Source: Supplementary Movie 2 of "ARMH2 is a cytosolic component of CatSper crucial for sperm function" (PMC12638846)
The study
The authors study CatSper, a sperm-specific calcium channel of the flagellar tail, and a testis-expressed protein, ARMH2. They made Armh2 knockout mice by CRISPR/Cas9 and test what ARMH2 does in sperm.

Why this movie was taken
It is the sperm waveform analysis. Cauda sperm from Armh2+/- mice (A, B, top row; the comparison group) and Armh2-/- mice (C, D, bottom row) were filmed at 0 min (A, C, left; uncapacitated) and after 90 min under capacitating conditions (B, D, right). Sperm had settled on fibronectin-coated glass dishes, at 37°C. The images are greyscale, and no fluorescent marker is described. Recorded at 200 fps; the authors state playback at 100 fps (half real speed), but this file has about 25 distinct frames among 127, so its exact timing is unsure. The 0 and 90 min labels are incubation times, not a clock. No scale bar is given.

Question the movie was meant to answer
How does the sperm tail move in each genotype, before and after 90 min of capacitating incubation, and do the four conditions differ?

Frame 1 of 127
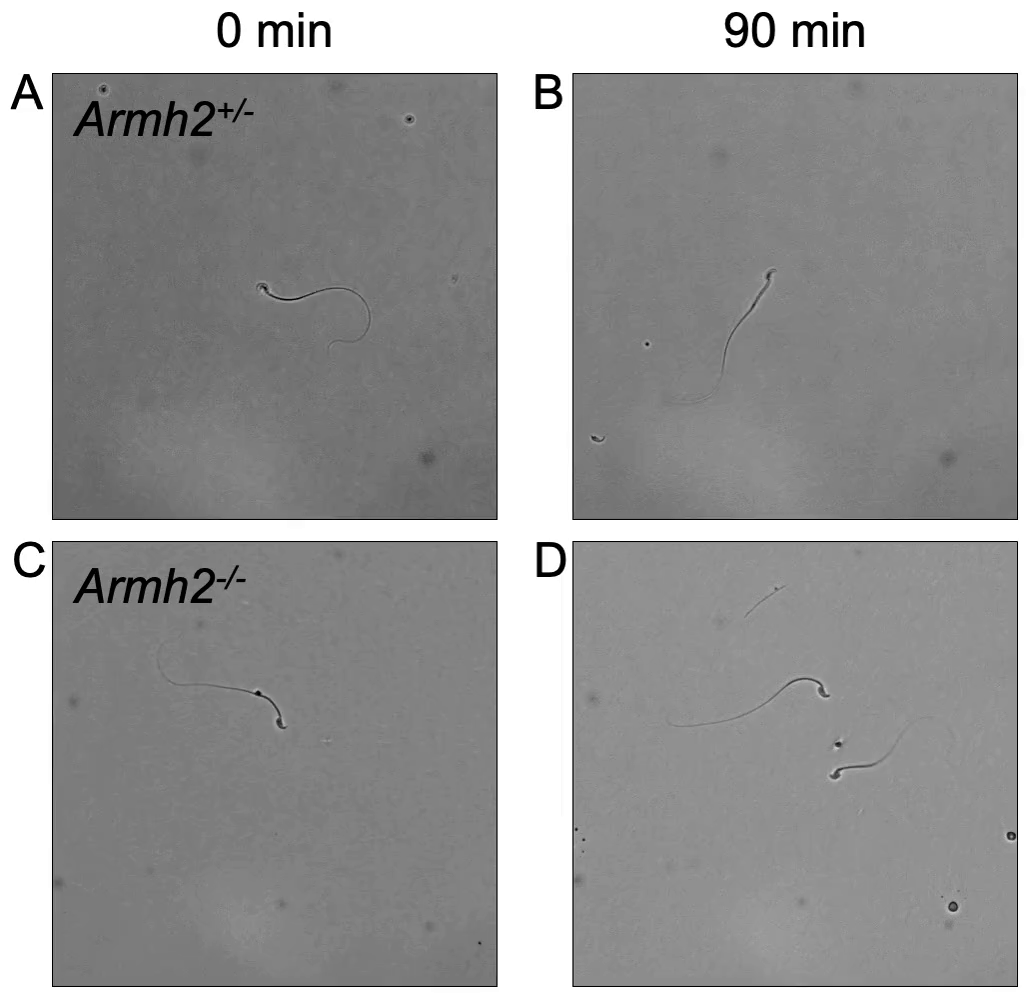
Each of these mouse sperm is a motor built around an axoneme: dynein slides microtubule doublets to bend the tail, while mitochondria sheathe the thicker midpiece behind the hooked head and a fibrous sheath stiffens the long principal piece. From other work, CatSper lies in the principal piece membrane. During capacitation, bicarbonate-driven cAMP signalling raises beating, and rising internal pH opens CatSper. The calcium entering makes the bends deeper and more asymmetric (hyperactivation), which helps sperm detach from the oviduct and penetrate the egg coat. The experiment asks whether tails lacking ARMH2 still make this shift; fibronectin should hold the heads so the tail beat can be followed.

All four conditions show at least one intact sperm with a curved tail. The uncapacitated heterozygote carries a deep bend far down its principal piece, whereas the uncapacitated knockout curves behind the head and again near the tip; the dark body on its tail is probably a retained cytoplasmic droplet. At 90 min the heterozygote's proximal tail is nearly straight, while a distal bend turns its faint end sideways. One capacitated knockout sperm bends strongly just behind its head. These are single moments of a possible beat, so they reveal neither amplitude, frequency nor a genotype difference yet.

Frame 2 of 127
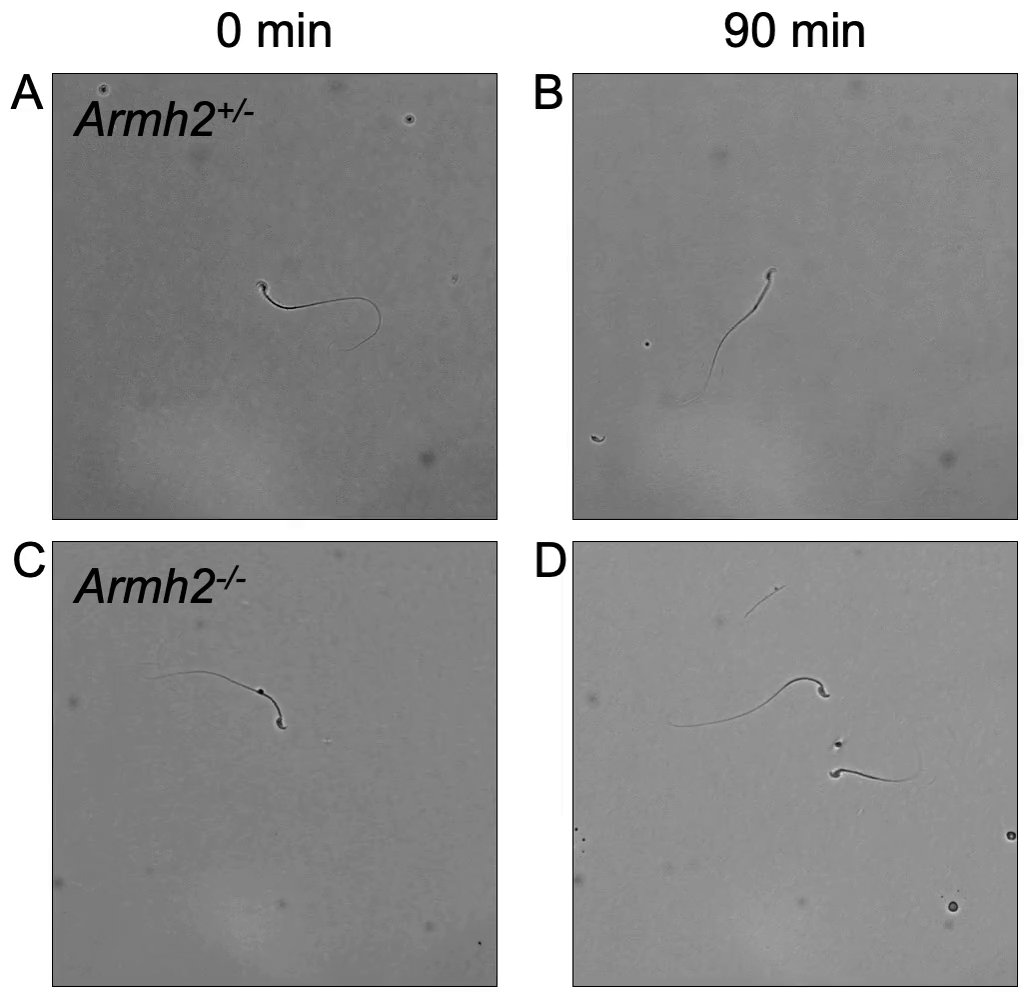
Dynein-driven bends are travelling along the tails of both genotypes, so losing ARMH2 does not stop the axoneme from beating. In the uncapacitated heterozygote, the deep distal bend has moved farther from the head and its hooked tip has opened out, while a new bend of opposite sense deepens behind the head, as expected if successive waves run from base to tip. In the uncapacitated knockout, the tip curve has straightened and the distal principal piece now arches the other way, yet the midpiece up to the droplet barely moves.

At 90 min, the lower knockout sperm changes most beyond its midpiece: the midpiece pivots only about 15 degrees on the anchored head, while the principal piece goes from a gentle double curve to a single bend of more than a right angle, still lifting the tip. The heterozygote changes less over this step, either because it beats slowly or because it was caught near a reversal. The upper knockout sperm holds its shape, so the strong bend noted earlier is not evidence of beating; it is probably immotile. One step cannot separate genotype from beat phase.

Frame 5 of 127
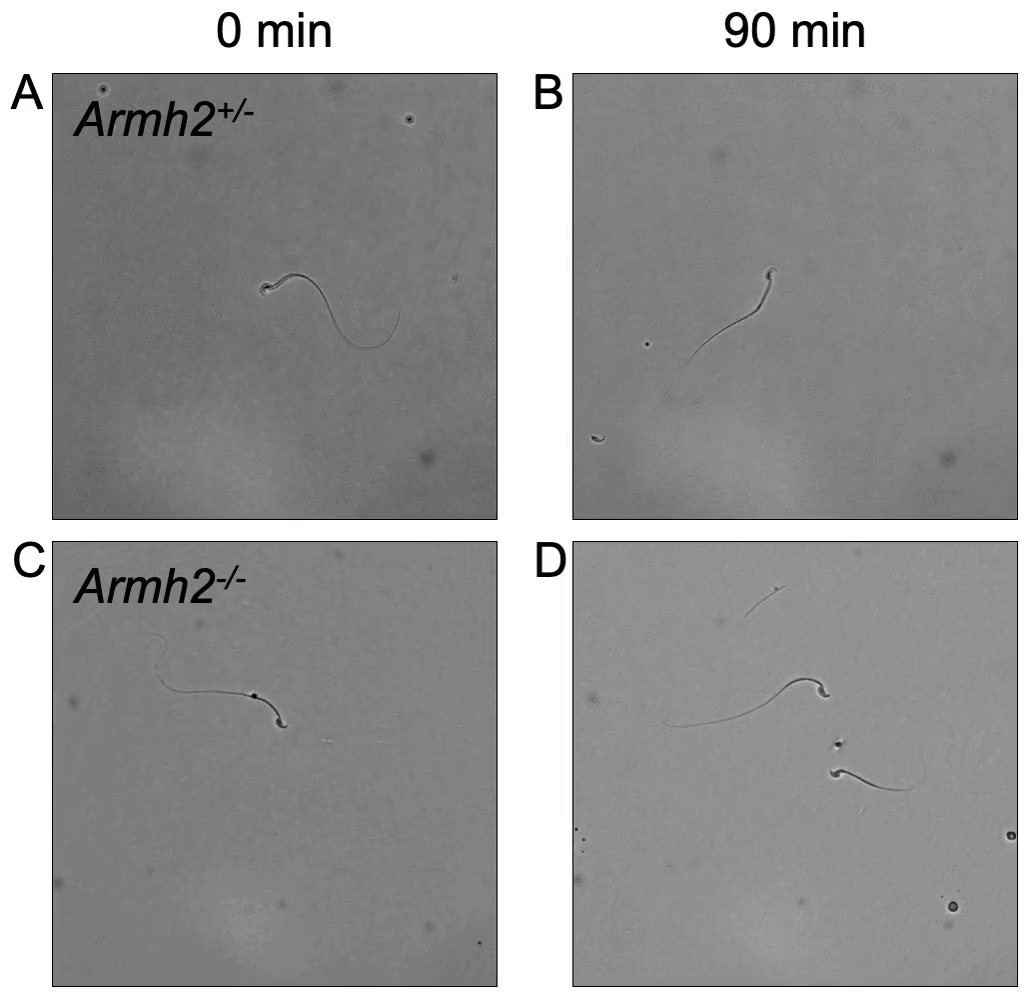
The capacitated tails now differ in pace. The heterozygote builds one bend slowly, in the same direction at each step, flexing near the end of the midpiece and carrying the principal piece to one side. This makes the earlier idea of a brief pause at reversal less likely. Slowness is one element of hyperactivation, but the flexure reaches only about 30 degrees, much less than the roughly 100 degree midpiece arch of the uncapacitated heterozygote, so depth does not yet support it. The motile knockout sperm instead runs a bend nearly to its tip and one step later carries another bend of the same sense in mid-tail, while its neighbour stays rigid. Its quicker pace could reflect missing hyperactivation, but sparse sampling and one motile cell cannot show that.

At 0 min, the heterozygote confirms base-to-tip propagation: the bend behind its head travels to the distal tail as an opposite midpiece bend replaces it, roughly half a beat. The knockout also sends a bend tipward and by the end nearly regains its opening shape. Its midpiece flexes more than I noted earlier, straightening and re-bending, but does not reverse curvature here.

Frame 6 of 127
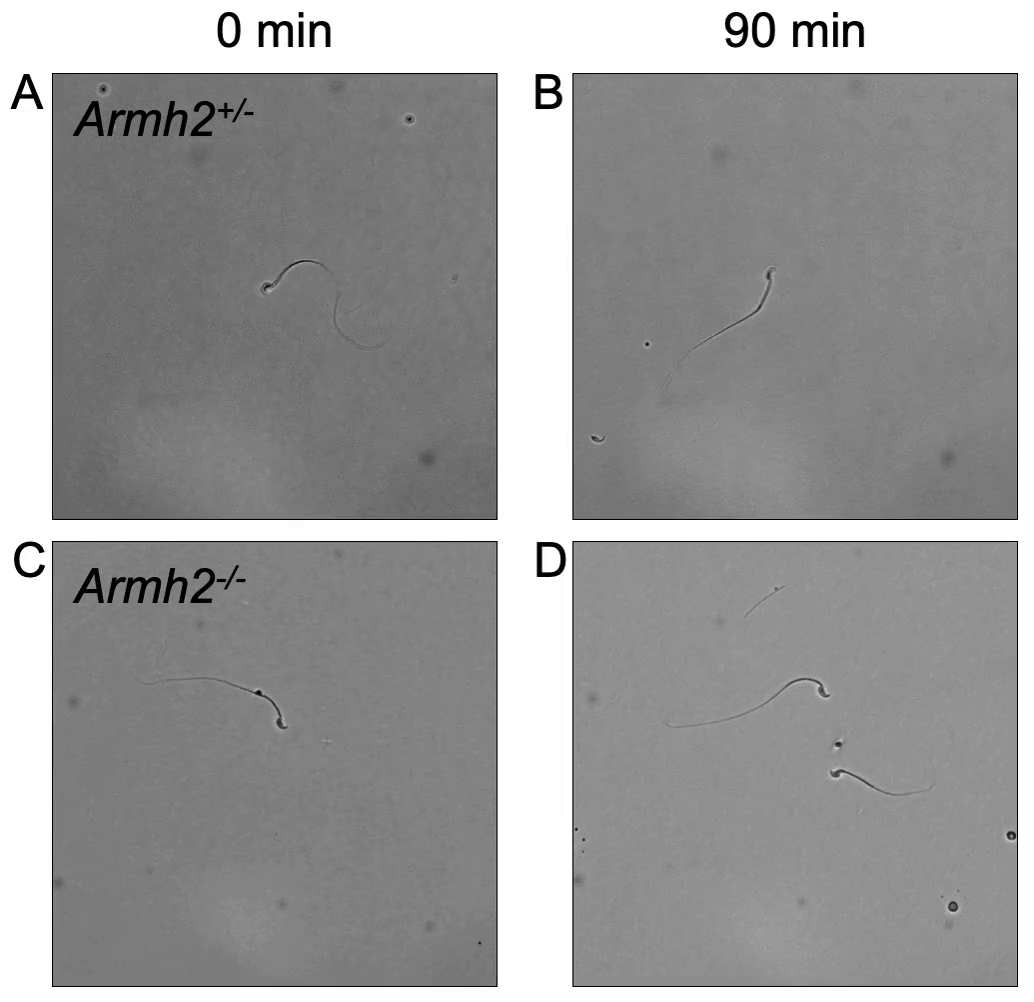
Both uncapacitated tails are passing bends off their tips, the end stage of the base-to-tip wave. In the heterozygote, the midpiece arch behind the held head grows taller while less of the tail extends past the distal bend, as expected if that bend is nearing the tip. Its broken, forked mid-tail is probably two moments blended as the principal piece moved fast, not damage, though motion out of focus could add to the gap. In the knockout, the hooked tip has largely opened out, leaving the tail arched one way from head to tip, so its distal axoneme still carries waves through.

At 90 min, the heterozygote's midpiece flexure persists while its principal piece swings slightly further and its faint tip lags behind. The motile knockout's sharp upturned end is reduced to a small kink near the tip, and a gentler bend of the same sense now occupies mid-tail; its neighbour remains still. A second bend close behind the first fits a quick beat, but one step cannot tell whether it is new or the same bend spread out.

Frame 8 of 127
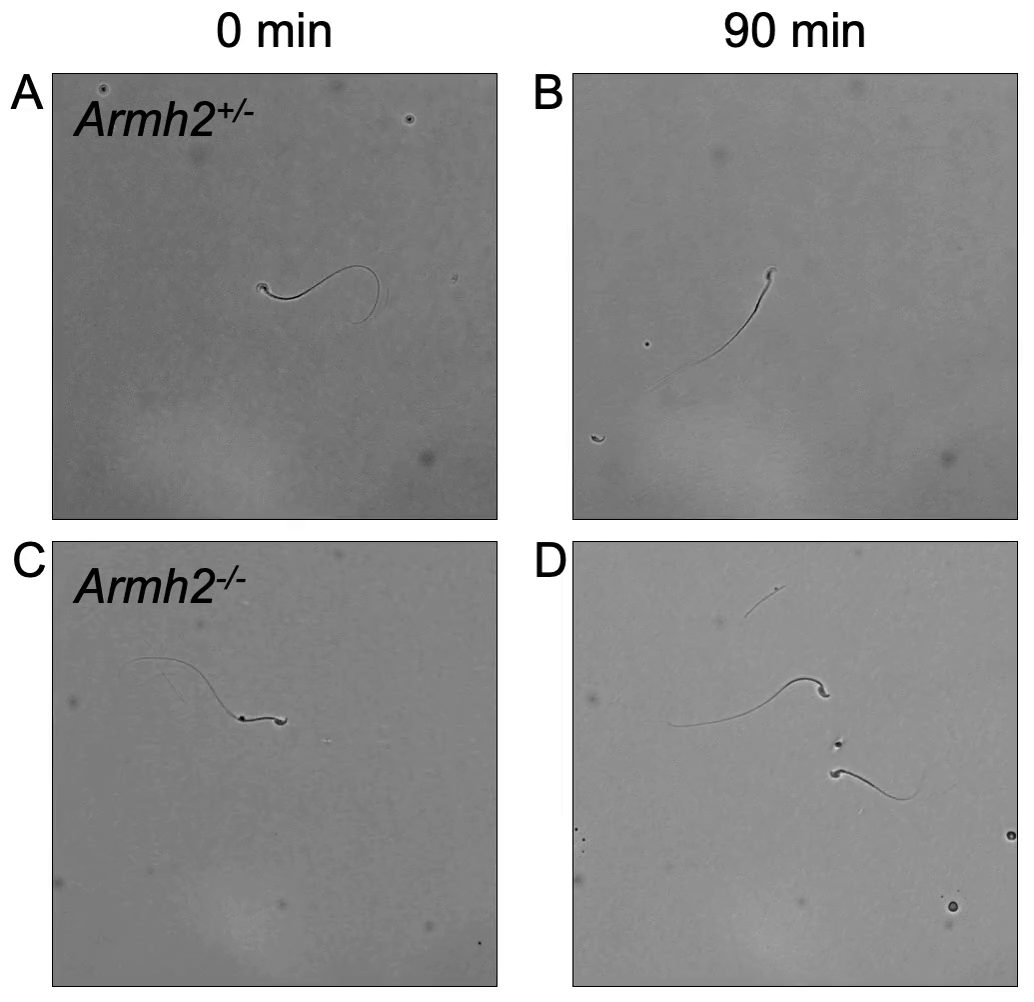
Both uncapacitated tails reverse their proximal bend and start a new wave. In the heterozygote, a trough replaces the midpiece arch, which travels into the principal piece and becomes a deep distal hook; the tail is back to nearly its opening shape, so one full beat has taken about seven frames. The unbroken tail also fits blending, rather than damage, as the cause of the earlier gap. In the knockout, the midpiece straightens abruptly and flexes the opposite way around the droplet as its arch moves tipward, while its head pivots about 50 degrees. Its midpiece can therefore reverse, and doublet sliding can switch sides without ARMH2.

At 90 min, the heterozygote's sharp midpiece flexure relaxes into a broader bend farther out, so it is propagating slowly rather than being held. The motile knockout keeps its proximal tail nearly fixed while its distal bend deepens and lifts the tip. In other work, capacitated sperm lacking the CatSper subunit CatSperζ are rigid from the midpiece to midway down the principal piece and beat only at the far end (PMC5362262). Here the proximal stiffness is similar, but the bending begins closer to the head.

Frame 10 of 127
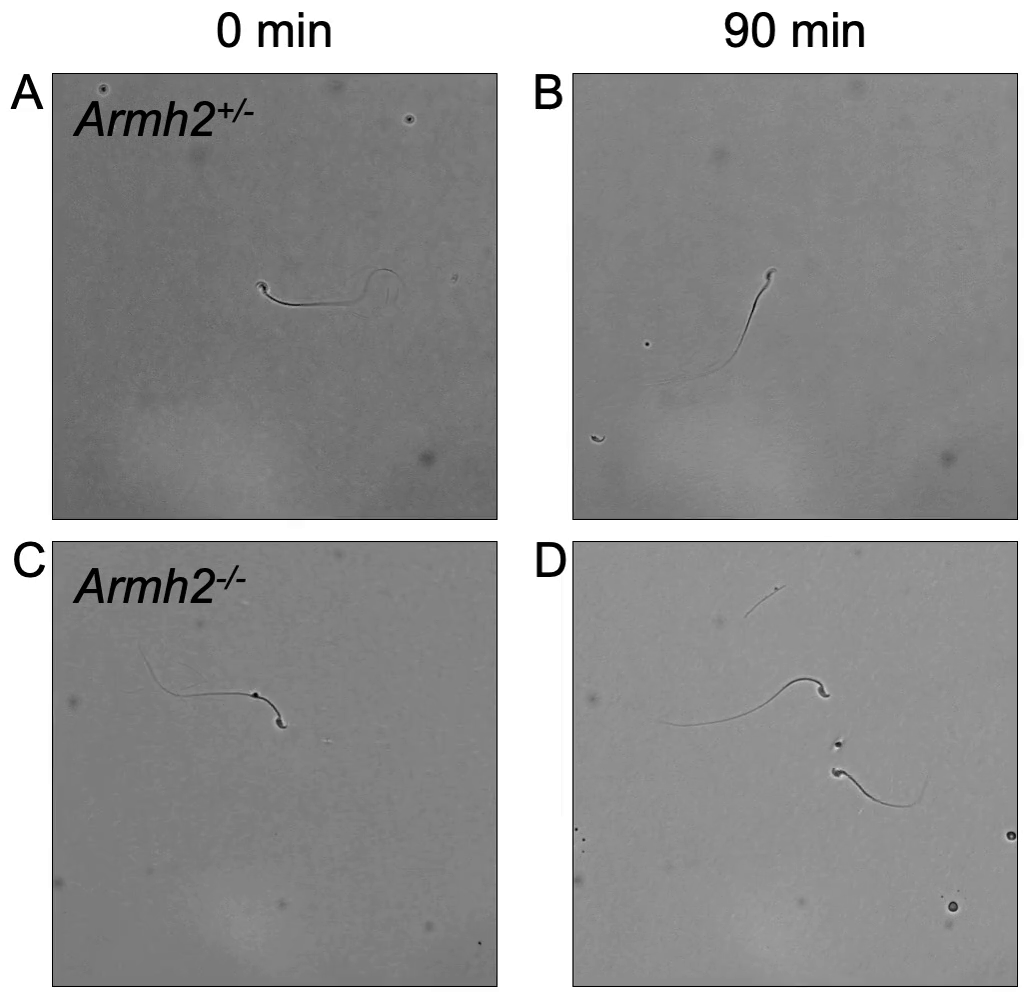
Both uncapacitated tails carry the bends begun in the last step outward, keeping the base-to-tip order. In the heterozygote, the trough behind the head spreads into a long, nearly straight stretch and its distal hook is pushed to the tip. In the knockout, the trough leaves the droplet region for the distal principal piece while a new opposite arch lifts the midpiece, so its dynein-driven bending again alternates sides. The knockout's head tilts with that arch, so fibronectin lets it pivot, and some midpiece displacement is rotation rather than bending.

At 90 min, the heterozygote's bend moves farther out and sharpens to about 70 degrees, past a midpiece that has straightened and begins to curve weakly the opposite way. The bend therefore propagates slowly and is starting to alternate, but it is shallower than the distal hooks of the uncapacitated cell, so only its pace suggests hyperactivation. The motile knockout's distal tail opens out, then turns up again while its proximal tail bends only modestly. That fits quick motion of the principal piece on a stiff midpiece, in one cell; its neighbour stays still.

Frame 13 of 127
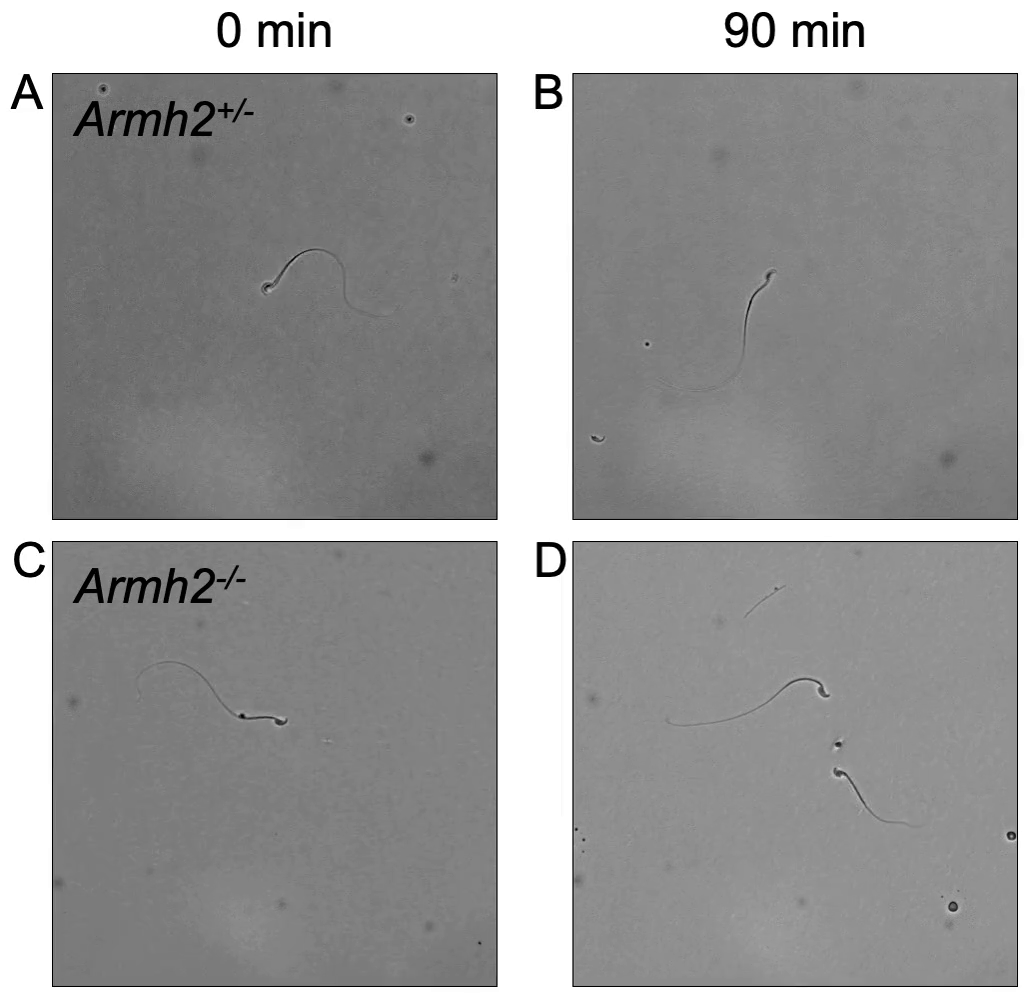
Both uncapacitated tails start another half-beat, and the two genotypes look broadly similarly paced. In the heterozygote, the midpiece switches from trough to arch while the old trough runs off the distal tail. The knockout's midpiece stays arched as its principal piece passes the bend tipward, then flips within one step, swinging the droplet across and turning the head. The heterozygote returns to a familiar shape after about seven frames and the knockout after about five, so ARMH2 loss does not slow this basal dynein rhythm, though sparse sampling could hide missed beats.

At 90 min, the heterozygote's opposite bend behind its head grows to about 45 degrees while the earlier bend, now near a right angle, sits in the distal half with much tail still beyond it. Its bending thus alternates, slowly; asymmetry needs a full cycle to judge. The motile knockout bends strongly in the first part of the principal piece, carries the bend to the distal tail within one step, then shows another in mid-tail. Its midpiece mainly changes angle and stays nearly straight, so the tail beats from just beyond a stiff midpiece rather than only near the tip. Its neighbour stays essentially still.

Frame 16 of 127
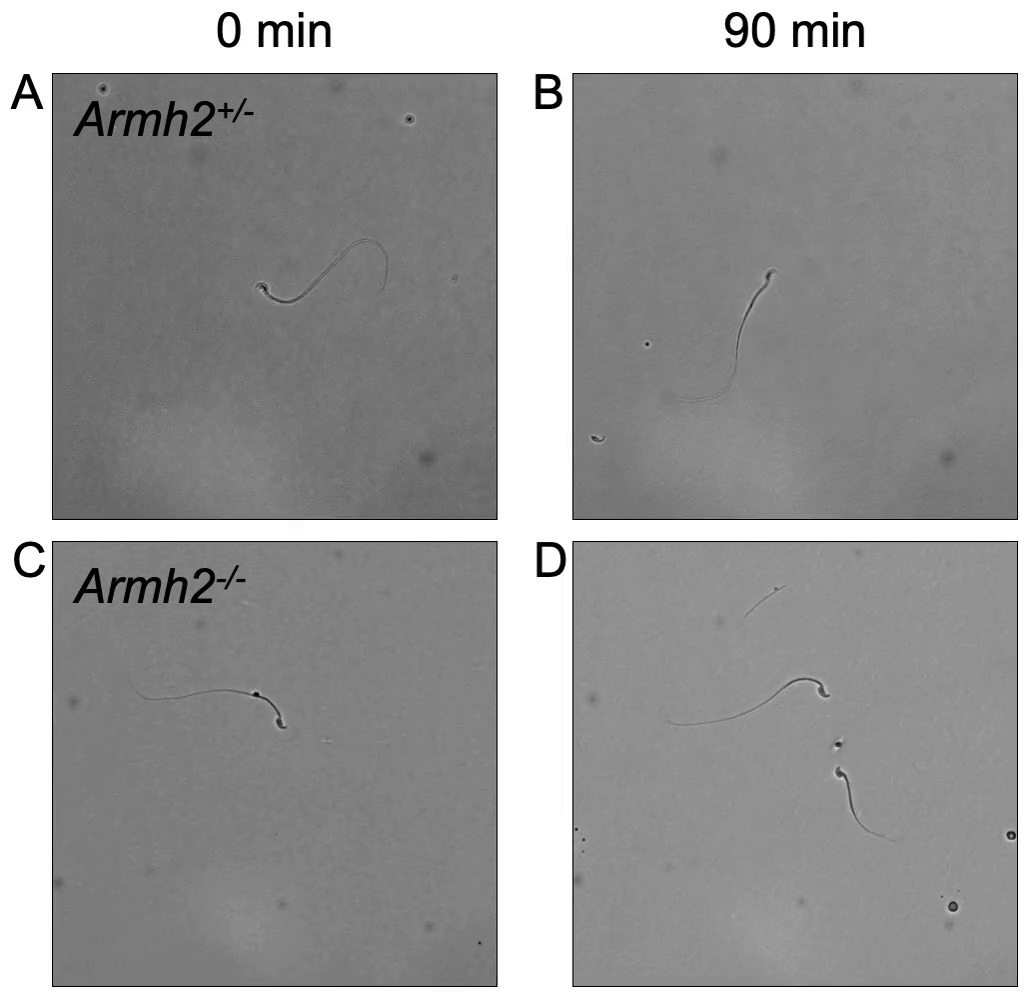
Both uncapacitated tails run another half-beat in near step, so the basal base-to-tip rhythm again looks similar with and without ARMH2. In the heterozygote, the midpiece arch travels out to hook the distal tail while a trough forms and deepens behind the head. In the knockout, the trough leaves the droplet region for the distal principal piece as the midpiece arches strongly and the head pivots. Its briefly forked tip is probably two blended moments, not damage.

At 90 min, the heterozygote is still moving the same distal bend toward its tip, leaving less tail beyond it, while the gentler opposite bend spreads outward from behind its head. Its capacitated beat is thus clearly slower than the uncapacitated one, as hyperactivation predicts, although its bends are shallower and these are different cells. The motile knockout's distal tail folds into a hairpin, then the whole tail turns about 25 degrees to a new angle with a broader bend. The straight midpiece follows that turn like a rod, so head pivoting explains most of the proximal displacement. Its neighbour stays still.

